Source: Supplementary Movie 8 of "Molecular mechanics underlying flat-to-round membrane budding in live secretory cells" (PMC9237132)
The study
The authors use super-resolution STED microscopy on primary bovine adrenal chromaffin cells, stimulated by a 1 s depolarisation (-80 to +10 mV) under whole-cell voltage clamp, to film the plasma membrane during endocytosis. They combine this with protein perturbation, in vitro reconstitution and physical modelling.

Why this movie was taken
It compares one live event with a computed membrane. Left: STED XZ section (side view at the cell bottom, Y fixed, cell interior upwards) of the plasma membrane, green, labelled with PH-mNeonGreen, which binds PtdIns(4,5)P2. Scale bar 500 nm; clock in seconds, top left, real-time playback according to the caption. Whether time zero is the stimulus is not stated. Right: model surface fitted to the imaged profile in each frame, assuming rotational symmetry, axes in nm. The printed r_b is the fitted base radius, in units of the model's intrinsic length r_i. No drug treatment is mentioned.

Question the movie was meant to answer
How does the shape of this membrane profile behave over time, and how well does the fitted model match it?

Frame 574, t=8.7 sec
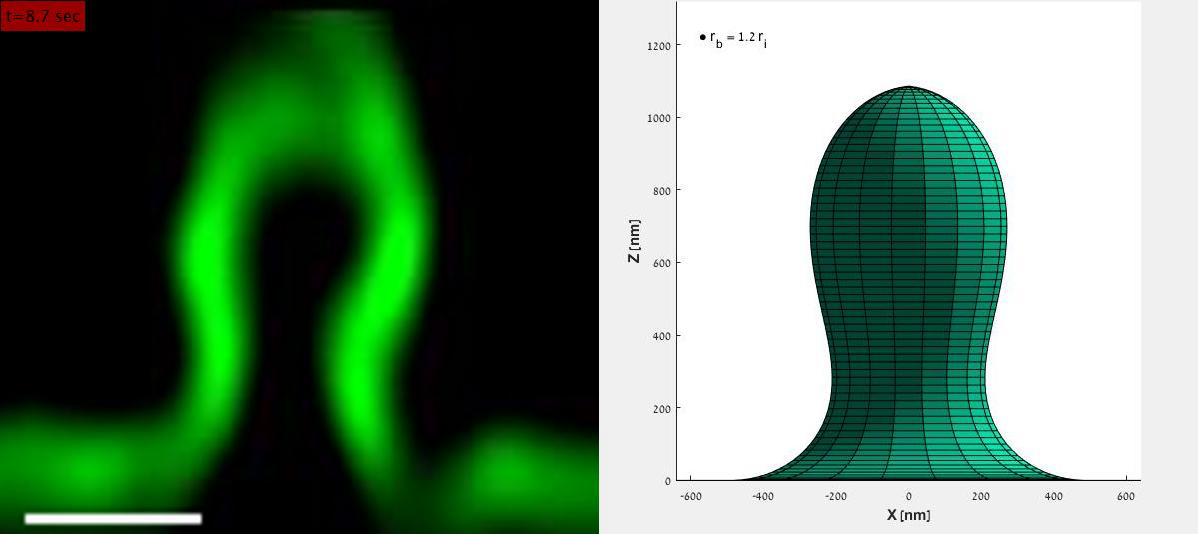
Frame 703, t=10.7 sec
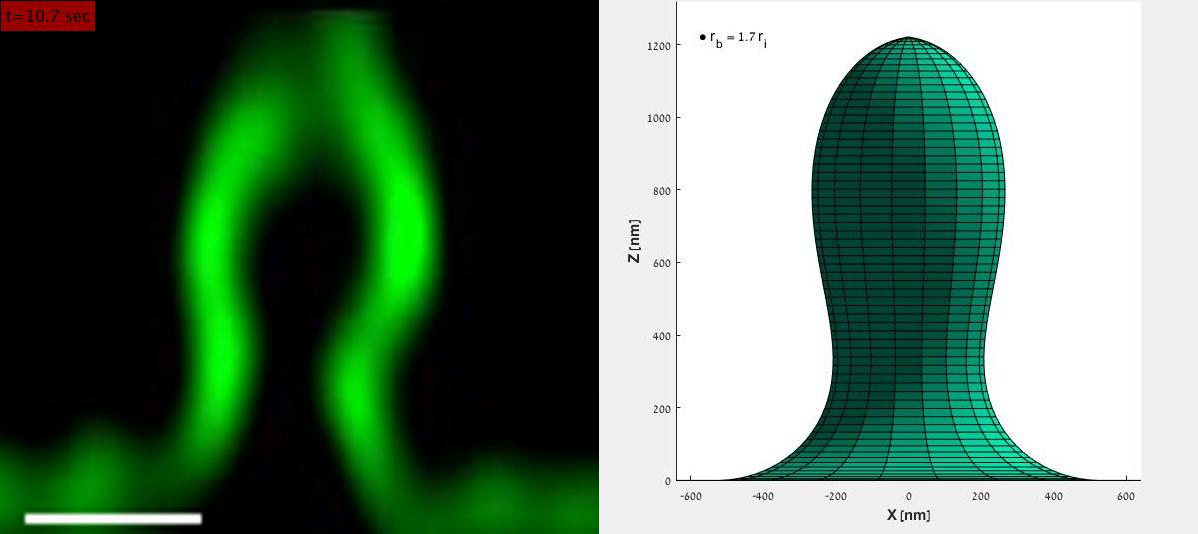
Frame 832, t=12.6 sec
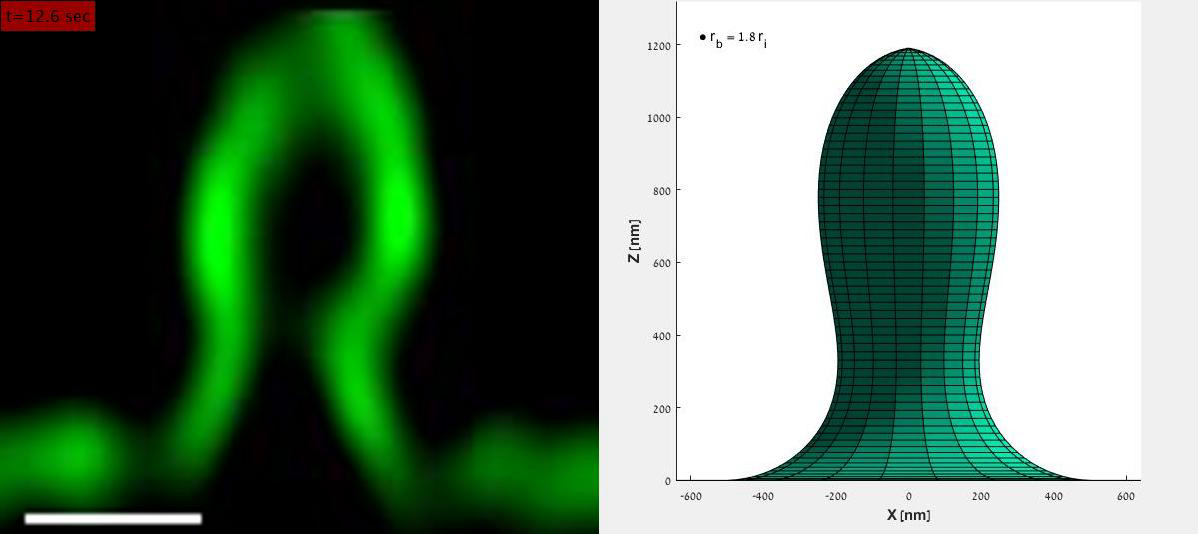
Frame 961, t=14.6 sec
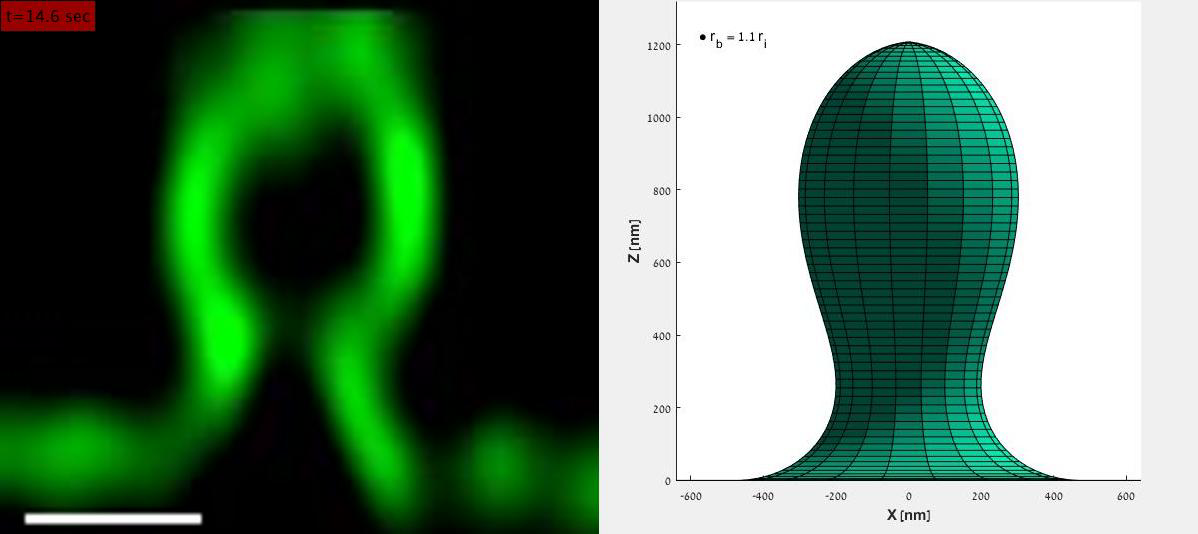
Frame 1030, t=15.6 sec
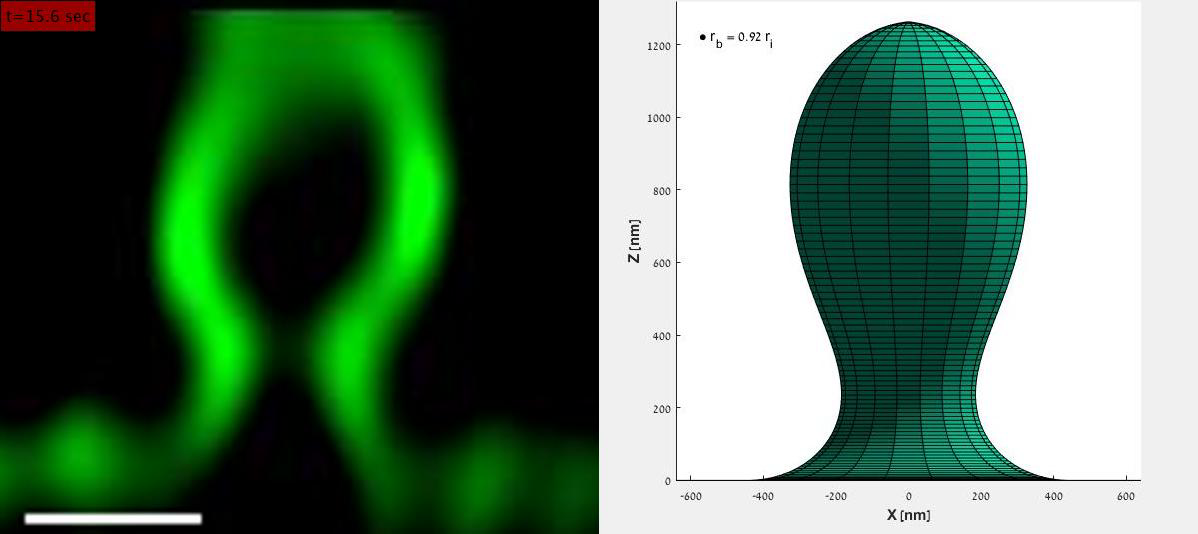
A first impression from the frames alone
The pinch forms partway up the invagination, leaving an open Λ-shaped skirt below the Ω. In the frames, the late profile has two tiers: a round head above a narrow neck, and below the neck a dark Λ-shaped mouth that stays wide. The fitted surface instead places its waist near 250 nm and narrows the foot. In simple Λ-to-Ω schemes the base itself closes. Here the visible constriction sits above a base that barely changes. I infer a localised constriction or scaffold at mid-height, which a smooth model closing from the base would not capture. If scission occurred there, it would leave a shallow Λ-shaped stump that could seed another invagination. A section tilted relative to the budding axis could produce the same look.

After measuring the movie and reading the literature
Membrane bud narrows above an open base
In one filmed membrane pocket, the narrowest point ended up about 350-390 nm above the flat cell surface while the mouth below stayed open, and the paper's fitted model placed that narrowing roughly 80-110 nm lower, but only in the last few seconds.

What cannot be tested comes first. This event has no dynamin label, no 3D stack and no closure, so a scaffold at the neck, a tilted section and a leftover stump all remain open.

What is seen: in this single event, from frame 794 on, the bud is narrowest 353 nm above the flat membrane by ridge, 388 nm by inner edge (119 correlated frames). Below, the flanks splay around an open mouth. That mouth is not strictly constant: it narrows about 12% from its widest to the end, against 26% for the fitted foot, and shows no net narrowing after frame 440. The neck tightens only 390 to 359 nm, while the head widens from 336 to 649 nm at 700 nm height.

The paper's model already has this geometry: its pore radius sits above a wider base radius. Image and fit agree on neck height until about frame 794, and then separate over the last four one-second blocks by 20, 56, 90 and 96 nm. Blurring the model or sliding it vertically does not close the gap. Yet the two flanks turn 43 nm apart, the baseline is uneven by 40 nm, and axial resolution is 150-200 nm. A symmetric three-parameter fit to an asymmetric or tilted bud could therefore produce much of it. I take an ordinary elastic neck plus asymmetry as the best account, with a separate neck ring as a weaker rival.

The other filmed lambda-to-omega event cuts both ways. Its neck also lies above the foot, near 200 nm, in 22 of 22 late frames. But its mouth narrows too (492 to 372 nm at 100 nm height, neck 471 to 295 nm) and its head shrinks rather than widens. So the elevated neck repeats in 1 of 1, and the steady mouth and head inflation in 0 of 1. Flat-to-lambda movies show no neck. Two panels show a skirt under a closing pore, one with dynamin at the pinch.

The source prints this shape for this very event, plots a falling base radius and reports excellent agreement. In the passages and figures read it does not state neck height, skirt or late gap. The fitted base radius is partly extrapolated beyond the traced legs (inference). What remains is a modest caution, from one event, against reading fitted base radius as imaged mouth width. A dynamin-labelled 3D stack followed through closure would decide.

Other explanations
1) A local ring or scaffold at the neck, distinct from the rim (about 0.25). FOR: neck sharper and higher than the fit late on; in Fig. 6f (1 example shown) dynamin flanks a pinch above the foot; Movie 2 shows dynamin beside both legs. AGAINST: neck ridge width falls only 390 to 359 nm here; in Movie 2 foot and neck narrow together (z=100: 492 to 372; neck 471 to 295 nm), as one constricting base would give. Untested in Movie 8: membrane label only.
2) Tilted or drifting section as the main source of the whole look (about 0.2). FOR: fixed Y plane, right flank kinks first, asymmetry. AGAINST: both flanks turn in; an off-axis cut of an upright symmetric body keeps neck height (geometry). No stack to test it.
3) Blur or baseline error alone (about 0.1). Blur shifts the waist by at most 32 nm and vertical shift barely helps. Deconvolution was not modelled.
4) Scission at the neck leaving a lambda stump: not reached; the movie ends with an inner opening of about 183 nm. Fig. 6c and 6f each show a skirt below a closed-looking pore, but later fate is not shown.

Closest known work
Nearest: PMC9237132 (source, opened), same event. Same: neck above a wider rim in model and images, dynamin beside the pore. Left as new: measured neck height, weak narrowing of the imaged mouth against the fitted foot, and a late gap to the fit, all in 1 event. PMC10761761 (review, passages opened): restates that lambda base width decreases as omega forms; no mid-height neck in passages read. PMC11166961 (passages opened): clathrin at the omega base/pore region constricts pores; base and pore treated together. PMC12526769 (abstract opening only, not opened): dynamin closes pores of preformed omegas. Shin et al. 2021 Neuron, cited by the source, was not found in the search and not read; it holds the main lambda-to-omega descriptions, so novelty is uncertain.

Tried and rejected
Blur as sole cause. Vertical misregistration as sole cause. Repeated frames. Three Movie 2 traces were discarded: checks jumped to a bright neighbouring spot, and the Movie 2 part of a check was noisy and failed by frame 65; its widths (379 to 211 nm, steady mouth) are withdrawn. A check replaces them; its overlay follows the legs but cuts corners near the crossing, so late necks may be overestimated, and its z=0 and z=50 widths are noisy. Also withdrawn: that an unchanged mouth repeats in Movie 2. Rejected from the first reader: that a base-closing model cannot give a neck above the base.

